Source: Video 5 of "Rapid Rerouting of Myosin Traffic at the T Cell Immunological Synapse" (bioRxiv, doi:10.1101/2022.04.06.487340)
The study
The authors use single myosin motors as probes of T cell actin. Cells settle on antibody-coated glass, are opened with detergent and fixed so their actin stays in place, and purified fluorescent myosin-5 or myosin-6 is added with ATP and followed by TIRF microscopy ("ex vivo motility assay"). Activating (anti-CD3/CD28) and non-activating (anti-CD28 only) surfaces are compared.

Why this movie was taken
It is the myosin-6 recording on the activating surface, where cells form an immunological synapse with the glass during 5 min before opening. Cells are Jurkat T cells, with no inhibitor stated. Red: actin stained with TMR-phalloidin, taken as one still image before the myosin series, so it cannot show actin changes. Green: added GFP-tagged myosin-6, a motor that walks toward actin pointed ends. Single panel, 30 × 30 µm, no printed clock or scale bar. Recorded at 2 Hz (0.5 s per frame), so 400 frames cover about 200 s.

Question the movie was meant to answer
Where on the actin of a cell on an activating surface does myosin-6 land and run, and in which directions relative to the cell centre?

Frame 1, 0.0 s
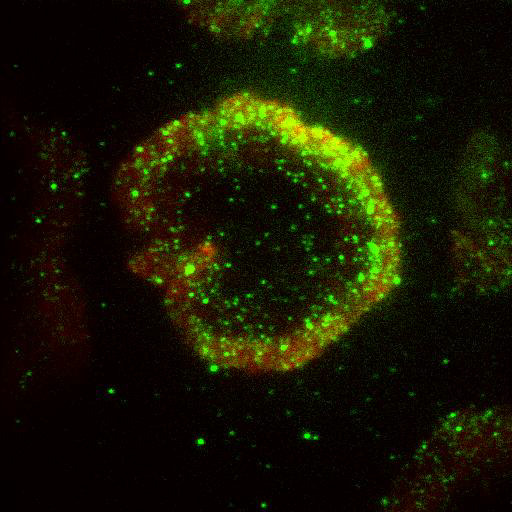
The Jurkat T cell has spread on the activating glass and built an immunological synapse, whose actin survives as a fixed, detergent-opened skeleton: a broad phalloidin-rich ring around an actin-poor centre, with a dense actin patch intruding beside a notch in the rim. In living synapses, Arp2/3 builds the branched outer network with most barbed ends toward the membrane, while formin-made filaments bundle into concentric arcs just inside it, and actin flows inward. Here polymerisation and flow are stopped, so directed movement of the added motors should report filament polarity. Myosin-6 steps toward pointed ends, powered by ATP, so on outward-facing barbed ends it should run toward the cell centre; arcs of mixed polarity could instead give sideways or opposing runs.

Myosin-6 has already bound widely. It is densest on the ring, where puncta merge along one stretch of the rim, and forms separate spots on the ring's inner border and across the centre. The central spots may sit on sparse actin too faint to see here, or stick to residual membrane or glass; scattered spots on the bare glass show that some sticking occurs. The brightest puncta are probably several motors together. One frame shows where motors are bound, but not which are walking or in which direction.

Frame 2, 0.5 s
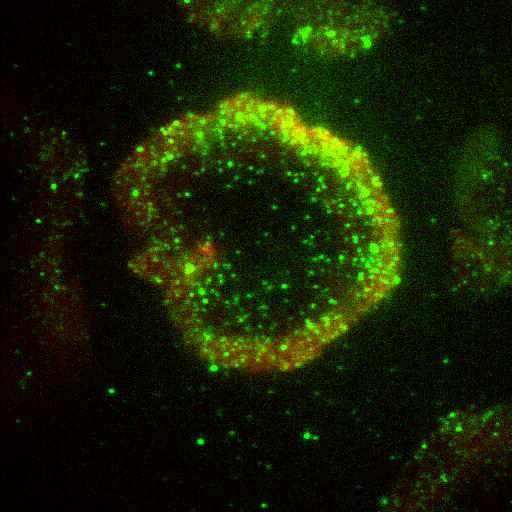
Myosin-6 is exchanging quickly on the fixed actin. Along the ring's inner border and across the actin-poor centre, about a third of the spots are gone within half a second and others have appeared, including bright ones under the upper arc and beside the lower inner edge. Most bright spots on the bare glass stay put, so this is not stage drift. The centre turns over at about the same rate as the ring, with about two thirds of spots still within 0.15 µm of where they were. That argues against the central spots being mainly stuck motors and suggests similar binding to sparse filaments there.

In other assays myosin-6 walks at roughly 0.1 to 0.3 µm/s, so one interval would carry it only about 0.05 to 0.15 µm, less than a spot's width. Larger rearrangements are therefore probably landing and release rather than runs, and no direction can be read yet. The crowded ring keeps its overall pattern mainly because most of its motors, like those in the centre, dwell longer than one frame.

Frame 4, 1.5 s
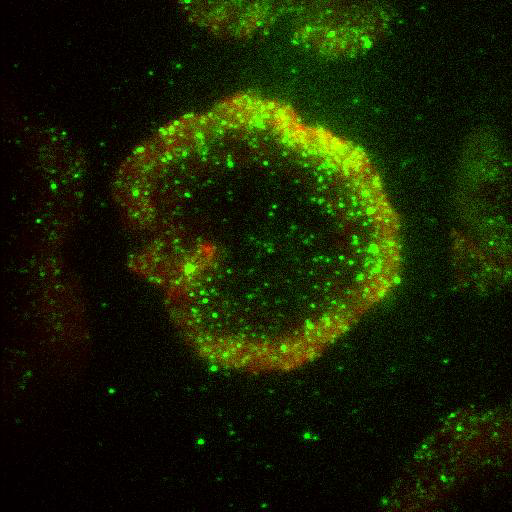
Myosin-6 now shows a mix of brief and longer binding on the fixed actin. In the actin-poor centre, some motors stay less than a second: a bright spot above the lower arc fades and is gone, while a loose group of dim spots appears near the middle. Others hold on for the full second, including one under the upper arc and a short row just inside the ring opposite the notch. That row probably marks motors sharing a thin filament or bundle too faint to see with phalloidin, though chance alignment is possible.

On a neighbouring cell, a bright myosin-6 cluster fades over two frames, as expected if several motors leave one after another.

At the speeds given earlier, a motor would advance only 0.1 to 0.3 µm in this interval. No spot makes a clear run, so the persistent ones may be walking slowly or paused, and polarity remains unread. The ring stays densely occupied despite this turnover.

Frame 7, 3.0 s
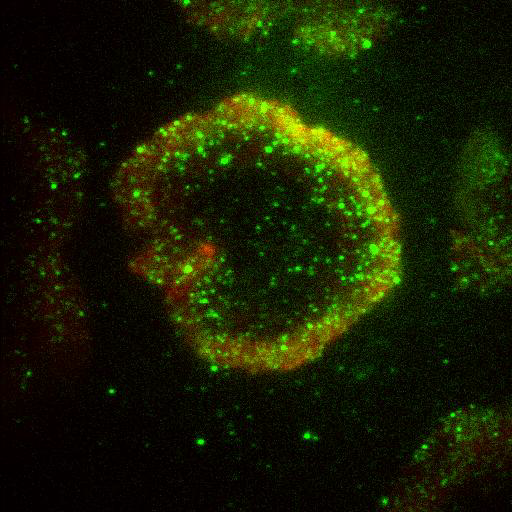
Myosin-6 now gives its first candidate for a run, while others on the actin stay paused. The bright spot under the upper arc shifts in the same general direction at every frame, by about 0.3 µm in 1.5 s. That is roughly 0.2 µm/s, within myosin-6's range in other assays. It moves mainly along the arc and slightly outward, not toward the centre. A real run this way would suit arc-like filaments lying sideways, but the spot also broadens and probably holds several motors, so exchange within it could shift its apparent centre.

By contrast, three motors in the row inside the ring opposite the notch do not move measurably over the same 1.5 s. Motors walking at those speeds would have advanced visibly, so these are probably paused or stalled, or are stuck.

The cluster on the dense actin patch dims at the last step, probably as some motors release. Central spots keep turning over within a frame or two.

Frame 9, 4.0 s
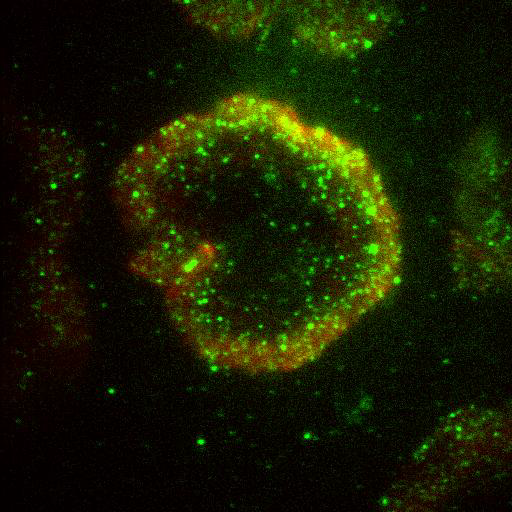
Myosin-6 on the fixed actin is still mostly landing, dwelling and releasing, and the candidate run has not continued. The bright spot under the upper arc holds its position for the whole second and dims sharply by the last frame. Its earlier shift now looks more like exchange within a cluster, although a short run followed by a pause and release remains possible.

On the dense actin patch, the myosin-6 cluster stays compact for half a second, then becomes a short rod extending about half a micrometre toward the patch's inner tip. That is too far for one walking step interval at the speeds given earlier, so another motor or small group has probably bound beside it, perhaps along one bundle.

Motors also form a string along the inner border of the upper ring, clearer than at the start, as expected if they occupy an arc-like bundle. It shows where they bind, not which way they walk. In the centre, several spots have released, while one near the inner ring opposite the notch stays fixed.

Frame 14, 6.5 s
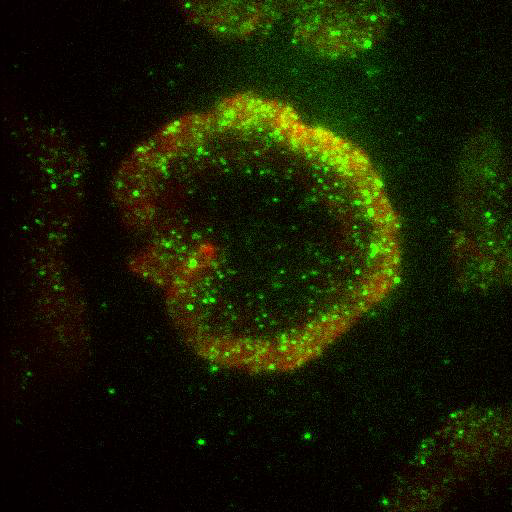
Myosin-6 mostly lands on and leaves the fixed actin without visibly travelling, but one motor beside the dense patch's tip gives a candidate outward run. It stays put from 4.0 to 4.5 s, then shifts about 0.5 µm toward the notch by 6.0 s while dimming. Replacement by a neighbour remains possible over so few frames, so this one event does not set the polarity there.

On the patch itself, the rod of motors lasts only one frame. It collapses to a compact spot near its inner end, probably because the outer motors release, and the spot then holds that position for about 2 s. Walking motors at the speeds given earlier would have moved 0.2 to 0.6 µm, so this group is probably paused, stalled or stuck. The rod's brief extension therefore weakens as a sign of travel toward the cell centre.

On the ring opposite the notch, a long-lived bright cluster stays in place but becomes irregular, as expected if motors join and leave beside it. In the actin-poor centre, a loose chain of spots forms and disperses within about a second. It may mark a sparse filament, but chance alignment fits equally well. The string along the upper inner ring has also broken up, which suggests that its motors were short-lived too.

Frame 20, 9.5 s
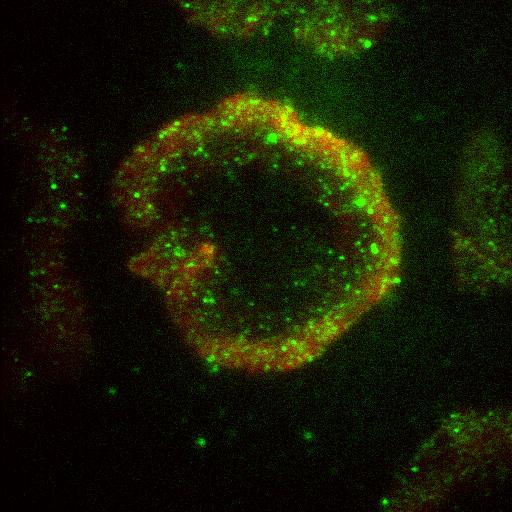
Myosin-6 now arrives in large groups as well as small ones. Between 8.0 and 8.5 s, two bright clusters appear where the ring meets the actin-poor centre, one under the upper ring and one further round, above the long-lived cluster opposite the notch. Each is bright from its first frame, so each probably landed as a preformed aggregate. Rapid gathering of separate motors is possible but less likely. Both then hold position for about 1 s, when a walker at the earlier speeds would cover 0.1 to 0.3 µm. Several motors gripping different filaments could hold an aggregate in place, so these clusters do not report polarity.

On the dense actin patch, the motor group elongates at 8.0 s, then fades and is almost gone by 9.5 s. That argues against permanent sticking, and suggests a long dwell ending in release. Central spots look sparser, but glass spots also dim and soften, so focus may contribute.

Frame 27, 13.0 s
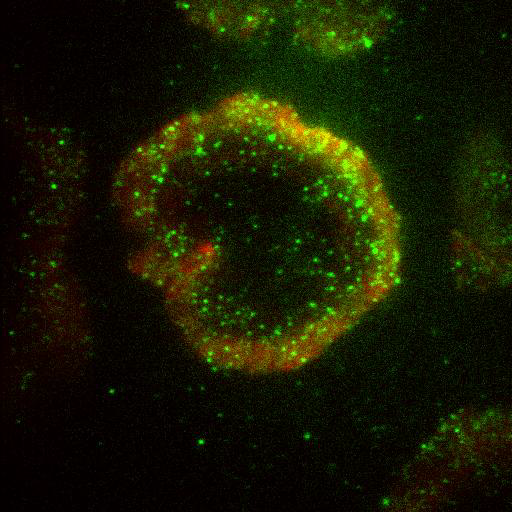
Myosin-6 now resolves into many separate small spots along the ring's inner border and in the outer part of the actin-poor centre, especially beside the upper ring away from the notch and inside the lower ring. The spots stuck to the glass sharpen over the same frames, so better focus probably explains much of this apparent gain. It also suggests that the sparse centre at 9.5 s was partly defocus rather than motor release. Most of these spots still come and go between frames, without forming a common inward or outward stream.

The large cluster under the upper ring stays within about 0.1 µm for the whole 3.5 s, when walkers at the earlier speeds would cover 0.35 to 1 µm. It is therefore anchored, and it shrinks only late, as motors leave or bleach. The second cluster, further round, elongates at 11.0 s and then gives way to smaller separate spots, probably by partial release and landing of neighbours.

The inner tip of the dense actin patch carries only faint myosin-6 despite its strong phalloidin stain. In a fast-exchanging system, one small site over a few seconds cannot show whether binding follows actin density.

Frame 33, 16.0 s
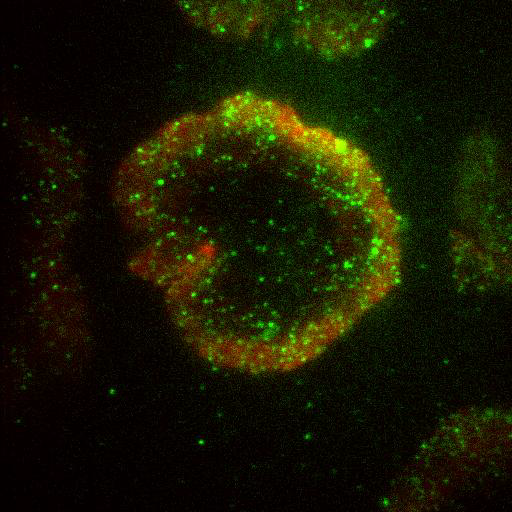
Myosin-6 now gives a better run, on the inner border opposite the notch. An isolated motor or small group holds still until 14.5 s, then moves about 0.3 µm along the border and slightly inward by 16.0 s, roughly 0.2 µm/s. A pause followed by sideways movement is what a walker on an arc-like filament would show.

Motors also keep returning to the same track along the inner border of the upper ring, on the side away from the notch. From 13.5 s onward, spots form a loose string parallel to the ring there, and although individual spots change from frame to frame, the string re-forms, ending as a nearly continuous line. Repeated landing in one strip makes chance alignment less likely and fits an arc-like bundle.

On the ring just outside it, a large myosin-6 cluster stands out from about 14.0 s and holds its place, probably as an aggregate or several motors gripping crowded filaments. The shrunken cluster under the upper ring is also still in place, now anchored for about 8 s.

In the actin-poor centre, two motors stay put from 14.5 s; one is gone at 16.0 s. The survivor shows no measurable travel in 1.5 s, when a walker should cover 0.15 to 0.45 µm, so it is probably paused or stuck.

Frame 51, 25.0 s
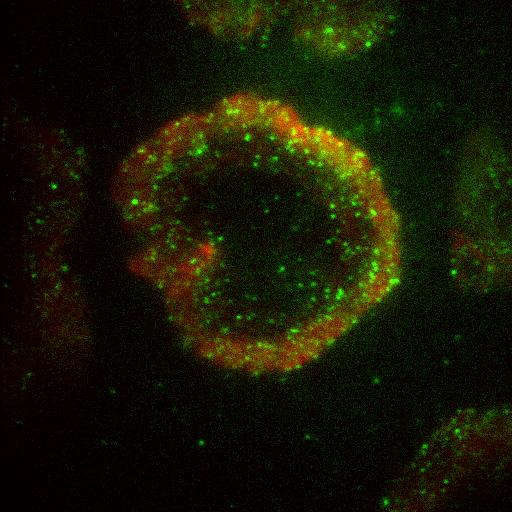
Myosin-6 has let go of several sites that looked anchored. The large cluster on the upper ring is still present at 17.5 s but fades by 19.0 s, after roughly 4 s of binding. The long-lived cluster opposite the notch sheds motors step by step and is only a dim spot by 24 to 25 s. These groups were therefore slow to release, not permanently stuck, although bleaching may contribute. A bright group at the outer rim a little further toward the lower ring does stay in place throughout.

A few motors do travel. At the outer rim of the lower ring, one advances steadily toward the cell centre, about 0.4 µm from 20.5 to 23.0 s, as expected on filaments with their barbed ends at the membrane. Other short runs in this interval go mostly along the ring, so the orientations are not all the same.

The string along the upper inner border also loosens into scattered spots, though its actin is fixed and remains. The whole ring carries fewer motors than at the start, and neighbouring cells have dimmed too. The shared fall fits bleaching of long-bound motors or fewer free motors better than a change in this cell's actin. New spots keep landing inside the lower ring and across the centre.

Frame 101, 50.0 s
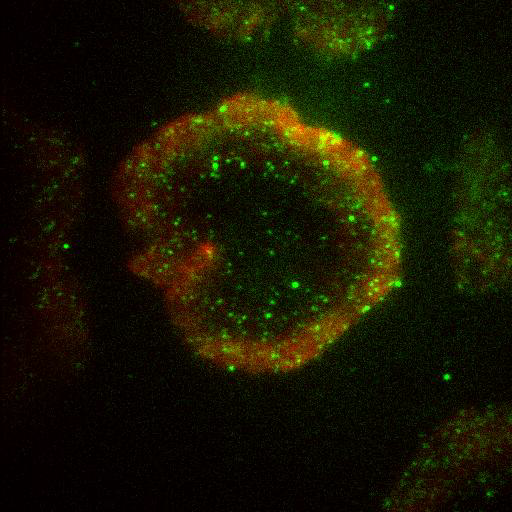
Myosin-6 keeps exchanging on the same zones of the fixed actin, and its total on the ring stops falling. Ring signal drops a little further until about 40 s, then levels off, so the early loss is not recovered but continued landing now balances release and bleaching. Motors repeatedly fill the inner border of the upper ring and the border opposite the notch, while the deep centre stays lightly occupied.

Short runs are now clear. On the inner border of the lower ring near the dense patch, one motor moves about 0.5 µm between 42.5 and 46.5 s, roughly 0.13 µm/s, mainly along the ring. Isolated motors that can be followed through each half second go along the ring about as often as inward and outward together, so no single polarity dominates.

At 29.0 s, motors form a short curved line of about 1 µm beneath the upper ring, roughly parallel to it. This fits binding along one arc-like bundle, but it lasts only about a second. Around 50.0 s, a short row under the notch-side upper ring lies more nearly radially, so filament orientations may be mixed.

Several glass-bound spots have also disappeared and a new one has landed, so sticking there is not permanent.

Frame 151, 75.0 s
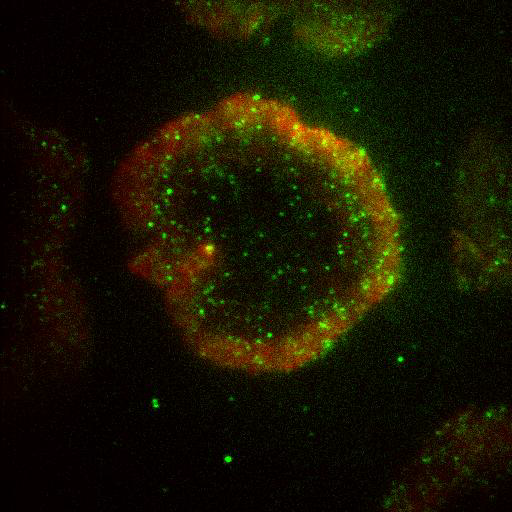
Myosin-6 continues to exchange at a steady level, with no build-up in the actin-poor centre. The centre looks fuller at 66.5 and 75.0 s than at 50.0 s, but its number of spots averages the same as over the preceding 25 s. Around 72 s the ring briefly shows fewer spots along its whole length, not only on the notch side, and then recovers. An inward accumulation of motors is therefore not supported.

Individual motors do walk. From the notch-side inner border, one moves about 0.45 µm toward the centre between 66.5 and 70.0 s. Inside the lower ring, another rests from 72.0 to 73.5 s and then moves along the ring by about 0.3 µm before 75.0 s. The isolated runs seen here go along the ring or inward, at roughly 0.1 to 0.2 µm/s.

A bright cluster lands in the centre at 70.5 s and is gone by 72.0 s, without moving, so it is probably an aggregate binding briefly. Similar bright spots newly on the glass at 75.0 s suggest aggregates are arriving from solution.

The dense patch's inner tip, largely unoccupied at 13.0 s, gains motors from 74.0 s and carries a bright myosin-6 spot at 75.0 s, so its actin can be bound, if only intermittently.

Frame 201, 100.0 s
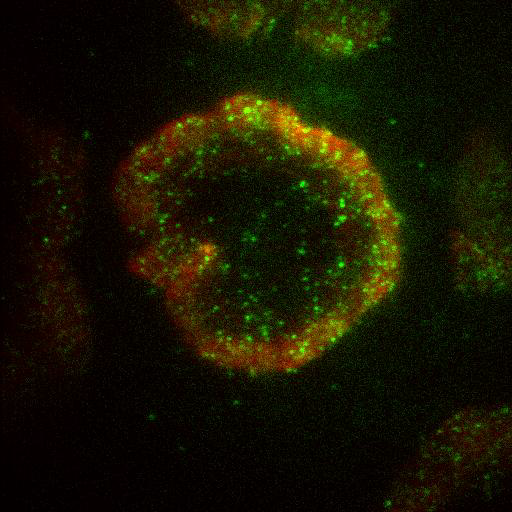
Myosin-6 is now close to a steady state on the fixed actin: motors leave and are replaced without progressive accumulation. The notch-side ring gains slightly by 100.0 s, as does the rest of the ring, while the centre stays variably occupied and its upper part is empty at 100.0 s.

Short runs continue against this steady background. At the rim opposite the notch, one motor moves about 0.4 µm along the ring between 87.5 and 90.0 s, roughly 0.17 µm/s. Most isolated runs in this interval go along the ring and the rest inward. Motors entering the centre this way would not pile up if they soon release, which fits the unchanging central number.

The strip inside the ring opposite the notch is occupied in every view, and at 100.0 s it holds a short row of bright spots roughly parallel to the ring, as expected on an arc-like bundle.

Beneath the notch-side upper ring, a bright cluster lands at 83.0 s, holds its place through 87.5 s and is gone at 88.0 s, so an anchored aggregate released abruptly. The dense patch looks sparsely bound in between but is speckled with motors again at 100.0 s.

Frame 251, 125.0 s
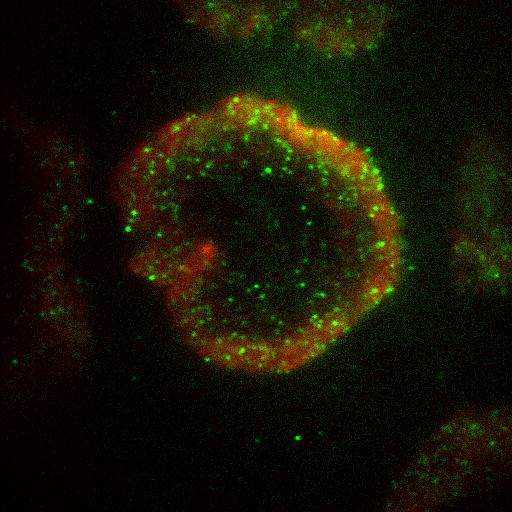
Myosin-6 is redistributing around the fixed synapse by landing and release, and no zone stays filled. Motors crowd the strip inside the ring opposite the notch at 104.0 s and still occupy much of it at 112.5 s, but only sparsely at 116.5 and 125.0 s. That corrects the earlier impression of constant occupation. The ring as a whole keeps its motors over the same time, so defocus alone does not explain the loss. Meanwhile motors still speckle the notch-side inner border, and bright ones sit along the outer rim of the upper ring away from the notch, so they have not all shifted inward.

Inside the upper ring, one motor moves about 0.4 µm from 113.0 to 116.0 s and then stops, heading along the ring and somewhat outward. The other isolated runs here are also mainly along the ring, with few inward, which fits tracks of mixed polarity.

At 112.5 s, three motors form a roughly radial row of about 1 µm in the actin-poor centre, gone by the next view. They may share a sparse filament, though chance alignment is possible.

The dense patch's tip carries or adjoins bright motors until 116.5 s, then is bare at 121.0 and 125.0 s, supporting intermittent binding.

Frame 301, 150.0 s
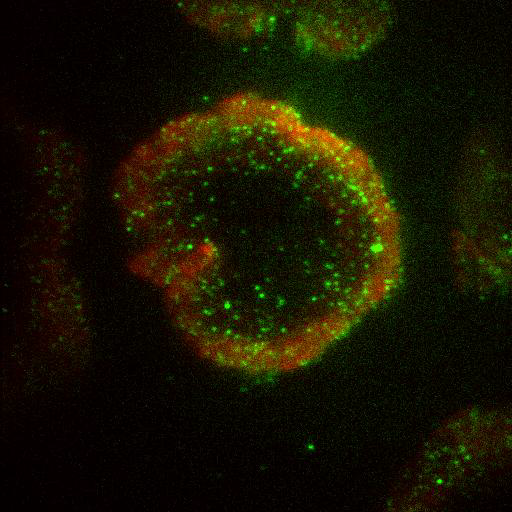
Myosin-6 is again refilling the inner side of the fixed actin ring, so the strip opposite the notch that had thinned by 125.0 s was only temporarily depleted. Motors return there by 129.0 s, crowd it at 137.5 s, then become somewhat sparser and shift in pattern. At 129.0 s a short row also lies beneath the upper ring, roughly parallel to it, as expected on an arc-like bundle, but it does not persist.

Motors run in different directions in different places. On the notch-side patch, one moves about 0.35 µm inward, toward the patch's tip, between 126.0 and 129.5 s. On the lower ring, another moves a similar distance along the ring between 135.0 and 138.0 s.

A large, irregular cluster lands abruptly on the ring opposite the notch at about 145.0 s, with an arm reaching about 1 µm inward. From about 147 s it shrinks to a compact core, its centre slightly further inward. An aggregate probably landed and shed motors; loss of material could itself shift its centre, so this is not clear walking.

Beside the dense patch's tip, a bright spot holds its place from 137.0 to 145.5 s and then vanishes. Another bright spot appears about 0.7 µm away at 146.0 s. A walker could not cover that in half a second, so this was replacement, not a run.

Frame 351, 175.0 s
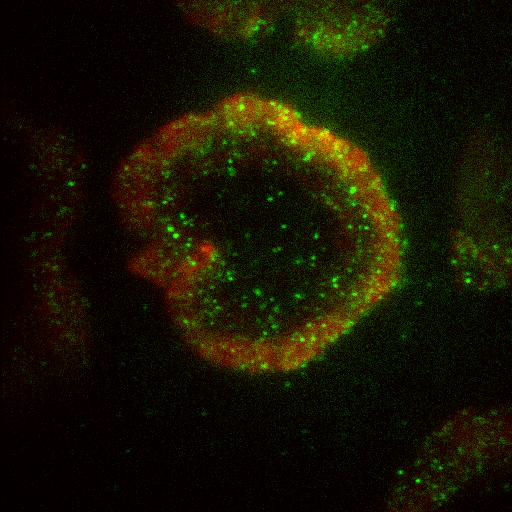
Myosin-6 continues to land, dwell and release on the fixed actin, and the longest dwells belong to bright groups rather than moving motors. The compact core left on the ring opposite the notch keeps its place, within about 0.1 µm, through 164.0 s and is gone at 165.0 s, nearly 20 s after the cluster landed. Walkers at the earlier speeds would have covered 2 µm or more. This supports the earlier reading that its inward shift came from lost material, and suggests an aggregate gripping several filaments.

Smaller spots can still travel. At the notch-side rim of the upper ring, one moves about 0.45 µm along the ring from 155.0 to 157.5 s, then rests, at roughly 0.2 µm/s while moving.

Beside the dense patch's tip, a bright spot occupies one position from 160.5 to 167.0 s and is then lost. A new cluster appears about 2 µm away by 170.0 s, on the notch-side inner border; soon after 171 s two bright spots lie there, probably through partial splitting and fresh landing.

The strip opposite the notch has fewer motors at 162.5 s. The still sparser view near 171.0 s coincides with loss of spots on every zone and on neighbouring cells, so defocus rather than release explains much of it; by 175.0 s the ring is fuller again.

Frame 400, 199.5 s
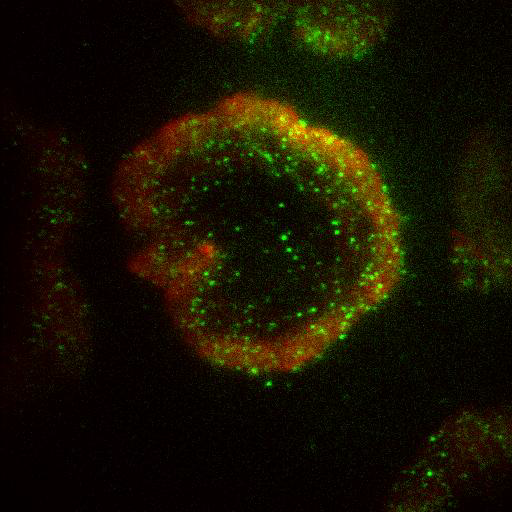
Myosin-6 ends the recording still landing on and leaving the fixed actin, mostly on the ring and its inner border. Binding has not run down further: the early fall ended by about 40 s, and spot numbers here are as high as at 100 s. Motors crowd the inner border of the upper ring away from the notch at 191.5 and 195.5 s, then spread into separate spots. The two bright spots beside the notch-side border are lost after 175.0 s, and motors cluster near there again at 191.5 s before clearing. Such repeated reloading suggests fresh motors from solution offset release and bleaching.

Motors also line up along the inner lower ring at 195.5 and 199.5 s, and in a streak of about 1 µm beneath the upper ring at 199.5 s. Both lie roughly parallel to the ring, as expected on arc-like bundles. Three bright central spots form a row in the last frame, perhaps on a sparse filament.

Runs differ in direction to the end. On the ring opposite the notch, one motor moves about 0.4 µm along the ring between 187.0 and 189.0 s. Inside the lower ring near the dense patch, another moves about 0.35 µm toward the centre between 188.0 and 189.5 s. Myosin-6 therefore has preferred binding zones but no common heading.

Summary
Purified myosin-6 reads out a Jurkat synapse skeleton that can no longer change: a phalloidin-rich ring, an actin-poor centre and a dense patch beside a notch. Motors mostly land, dwell and release. About a third of spots are gone within 0.5 s at the start, in ring and centre alike, while bright clusters, probably aggregates, stay anchored for seconds (8.5 to 16.0 s, 145 to 164 s) before release. A minority of motors walk: isolated ones make runs of about 0.3 to 0.5 µm at roughly 0.1 to 0.2 µm/s (42.5 to 46.5 s, 113.0 to 116.0 s, 126.0 to 129.5 s). Ring signal falls by about 40% in the first 40 s, alongside neighbouring cells and glass, then stays level to 199.5 s. Bleaching of long-bound motors or fewer free motors could explain the fall; landing then balances loss. Zones still empty and refill, as opposite the notch from 125.0 to 137.5 s.

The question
Landing is clear. Bound motors follow the actin: after 40 s they average about 1 spot per µm² or more where phalloidin is strongest and 0.1 to 0.3 in the centre. A second, concentric band lies about 3.5 to 4.5 µm inside the upper edge, at the faint inner margin of the ring.

Running directions are mixed. Of 97 short runs by isolated motors, 56 go mainly along the ring, in both senses, 27 inward and 14 outward. That is not clearly different from no preference, with at most a mild lean along the ring and inward. On the microvilli of the non-activating cell (Supplemental Video 4), the same measure gives 40 inward and 5 outward of 53, so a strong bias would have been seen. The activating surface therefore does not give myosin-6 one inward stream, though branched actin with outward barbed ends alone would predict that. Arcs of mixed polarity, which synapses build from formin-made filaments [PMC5560663], fit better. About half of the isolated motors that stay for 2 s or more barely move, and runs in the most crowded ring could not be followed.

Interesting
1. Motors run both ways along the ring in about equal numbers (29 and 27). Antiparallel arcs would do this, but so would a disordered branched mesh. The directions are measured; the arrangement is a guess. Overlaying runs on super-resolved actin, with and without formin inhibition before opening, would test it.

2. The inner band under the upper ring binds as many motors as actin two to three times brighter nearby, and the band recurs in separate halves of the later recording. Filaments there may be more accessible or lack blocking proteins. I am fairly sure of the band, unsure of the cause. Staining for tropomyosin, myosin-2 and crosslinkers would help. The dense patch's tip, often empty in single frames, is over time occupied about as often as other ring sites.

3. Bright clusters stay anchored, then leave abruptly, one after nearly 20 s (landed about 145 s, gone at 165.0 s). Several motors gripping differently oriented filaments could stall each other. I am sure of the dwell, unsure of the mechanism. Removing aggregates, counting bleaching steps and varying ATP would test this.

